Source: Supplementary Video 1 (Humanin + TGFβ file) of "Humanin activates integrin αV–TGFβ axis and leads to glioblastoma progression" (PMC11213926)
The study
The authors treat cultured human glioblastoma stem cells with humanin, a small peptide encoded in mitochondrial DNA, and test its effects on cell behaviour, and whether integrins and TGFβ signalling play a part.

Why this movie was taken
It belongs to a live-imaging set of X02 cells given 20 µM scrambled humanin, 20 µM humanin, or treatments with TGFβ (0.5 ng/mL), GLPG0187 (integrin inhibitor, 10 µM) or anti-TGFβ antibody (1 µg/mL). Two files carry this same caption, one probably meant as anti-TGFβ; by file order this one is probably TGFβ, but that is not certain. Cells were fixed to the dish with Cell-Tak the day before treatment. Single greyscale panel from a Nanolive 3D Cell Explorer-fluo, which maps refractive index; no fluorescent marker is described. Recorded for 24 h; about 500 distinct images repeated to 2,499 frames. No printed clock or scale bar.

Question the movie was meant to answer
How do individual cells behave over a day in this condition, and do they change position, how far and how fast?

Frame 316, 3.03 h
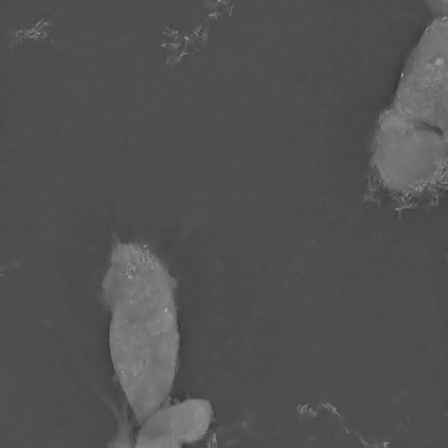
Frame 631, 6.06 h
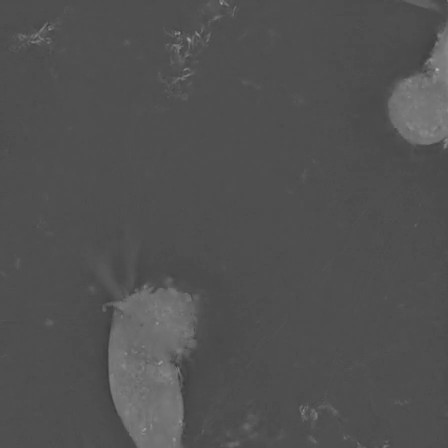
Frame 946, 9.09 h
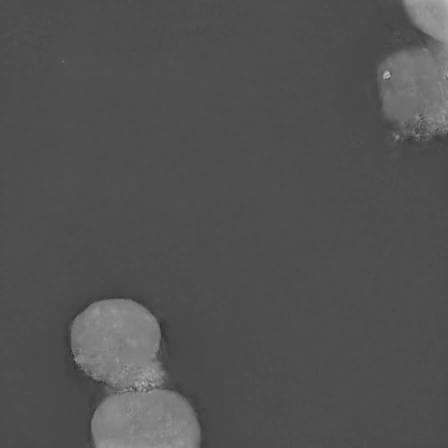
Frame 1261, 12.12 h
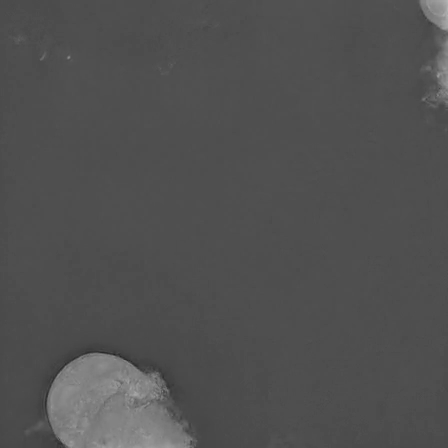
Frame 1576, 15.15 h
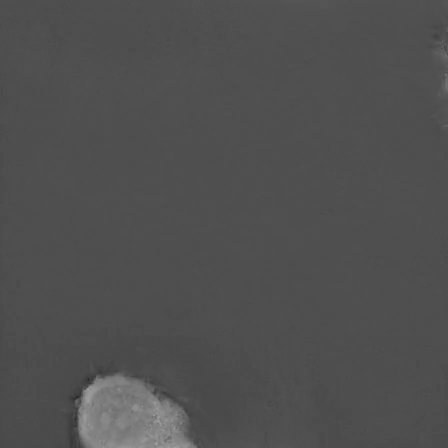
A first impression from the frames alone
A granular, spiky domain may persist for many hours and work as a natural marker of cell rotation. Seen: rough dense texture sits at the free end and along the contact seam at 2.74 to 3.03 h. It lies on the partner's flank away from the separated group at 6.85 h, toward its base at 7.54 to 8.22 h, in the neck at 9.09 to 9.60 h, then on the flank facing the separated group from 10.28 h, and becomes a tuft by 17.14 h. The summary begins with the junctional patch. The earlier positions suggest one domain moving around the cell, though it is lost or unclear near 3.42 h. Inference: a stable cortical pole, such as a uropod-like or microvillus-rich region, may be carried by a rolling cell, or a contact may keep generating it. The optical section jump before 8.95 h limits continuity.

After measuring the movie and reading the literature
Rough patch persists in seam between two cells
In one pair of touching glioblastoma cells, a rough, spiky patch stays in the groove between them for about eight and a half hours, but whether it marks one cell's rotation could not be established, and it may be either a known kind of surface pole or fibrous material stuck to the cells.

The test that matters most, whether the patch turns with its cell, did not come out clearly. Turning agreed well in one of three windows, in one cell pair, and other measurements went against it. The marker idea is not established.

What is seen is simpler. Two cells stay in contact at the lower left: a rounded cap and a broader cell below. From 8.95 h a rough, bright patch lies in the groove between them. By eye it lasts to about 17.5 h, first under the cap, then on its right flank, finally as a spiky tuft. Its fine texture is 2.2-3.3 times the pair's median to about 15.6 h, with detector failures in one stretch before then and often after.

The longer history is not one domain. A worm-like clump rides the free end at 1.4-3.3 h, round blebs then appear on the opposite flank, and another granular area appears at 6.4 h. At 8.95 h the optical plane jumps: dish debris disappears and a spiky skirt on another cell reappears in the same frame.

From 9.0 to 12.5 h, with the patch left out, cap texture turned -65 degrees, the patch -67 and the contact direction -70, so the whole pair turning is enough. From 9.0 to 10.5 h the patch turned -32 with little change in contact direction, but the cap gave -36 or -19 depending on the ring measured. Run backwards, the chain returned 36, not 65. From 12.5 to 13.6 h the rings gave +28 and -12 against about +23 for the patch. Late on, all turned little and the patch detector was poor. From 15.2 to 15.9 h nucleoli and patch moved in opposite senses, +12 and -13; nuclei can turn inside cells, so this weakens rather than refutes.

Similar patches appear by eye in three of four other movies: with scrambled humanin and in the other TGFβ file at close view, and with GLPG0187 on an overview only. Humanin or TGFβ therefore need not cause them. In one movie a cell's tip carries a tuft merging with dish fibres, so adherent material is as likely as folded membrane. Cause and composition are untested.

The paper uses the movies only for distance and velocity. The nearest opened paper describes a stable, folded, ezrin-rich pole on detached tumour cells; another shows cells harvesting matrix fibrils. This is at most a label-free example of a known kind. Full stacks with F-actin, ezrin and fibronectin labels would decide.

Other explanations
1. Folded membrane pole (uropod-like or single-cell pole), about 35%. For: long life, edge tuft, known to form from retracting protrusions. Against: no label; some patches are worm-like rather than folds.
2. Adherent fibrous material (coating, secreted matrix, debris or peptide aggregate), about 35%. For: same worm-like look as dish debris; in the other TGFβ file a trailing tip carries a tuft that merges with fibres on the dish; a debris strand in this movie shifts and changes shape at 6.3-7.8 h. Against: pick-up onto this cap was not seen; debris identity unknown.
3. Contact keeps regenerating a ruffled rim, about 20%. For: patch stays at or near the seam and over 936-1296 turned as the contact did (-67 and -70). Against: it turned before the contact did at 9-10.5 h; free-edge patches exist (and 1.4-3.3 h here).
4. Optical plane or reconstruction effect alone, about 10%. For: abrupt change at 931 in both cells; dark halos near thick cells late. Against: a detailed, moving patch visible over hundreds of later frames.

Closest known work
PMC5830403 (opened, passages) is nearest: tumour cells in suspension keep one stable pole of folded membrane with ezrin and actin, often left by a retracting protrusion; it persists on rounding and attachment and reorients; depolarisation was tested in U87 glioblastoma. Same: one long-lived rough region on a rounded tumour cell. Differs: labelled single cells; no pair seam, no label-free view. Left as new: only a label-free example at a seam in one X02 pair, if it is that structure at all. PMC3741624 (opened, passages): stem cells harvest and pull fibronectin fibrils within 24 h; precedent for the adherent-material rival, different cells, no carried clump. Not opened, abstracts only: PMC6744547 (polarised circulating tumour cells), PMC3619129 (T-cell uropods), PMC3184095 (fibronectin assembly and glioblastoma cohesion).

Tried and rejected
First texture detector, locked on outlines; automatic nucleolus peaks, which found rim granules, replaced by seeded tracking. Humanin-specific patch, rejected by similar patches with scrambled peptide. Linking 2.7-3.0 h to later patches, rejected for the gap, opposite-flank blebs and plane jump. Rotation sum as proof of a marker, rejected for failed backward closure and inner-annulus disagreement. Search for humanin fibrils gave no direct report.

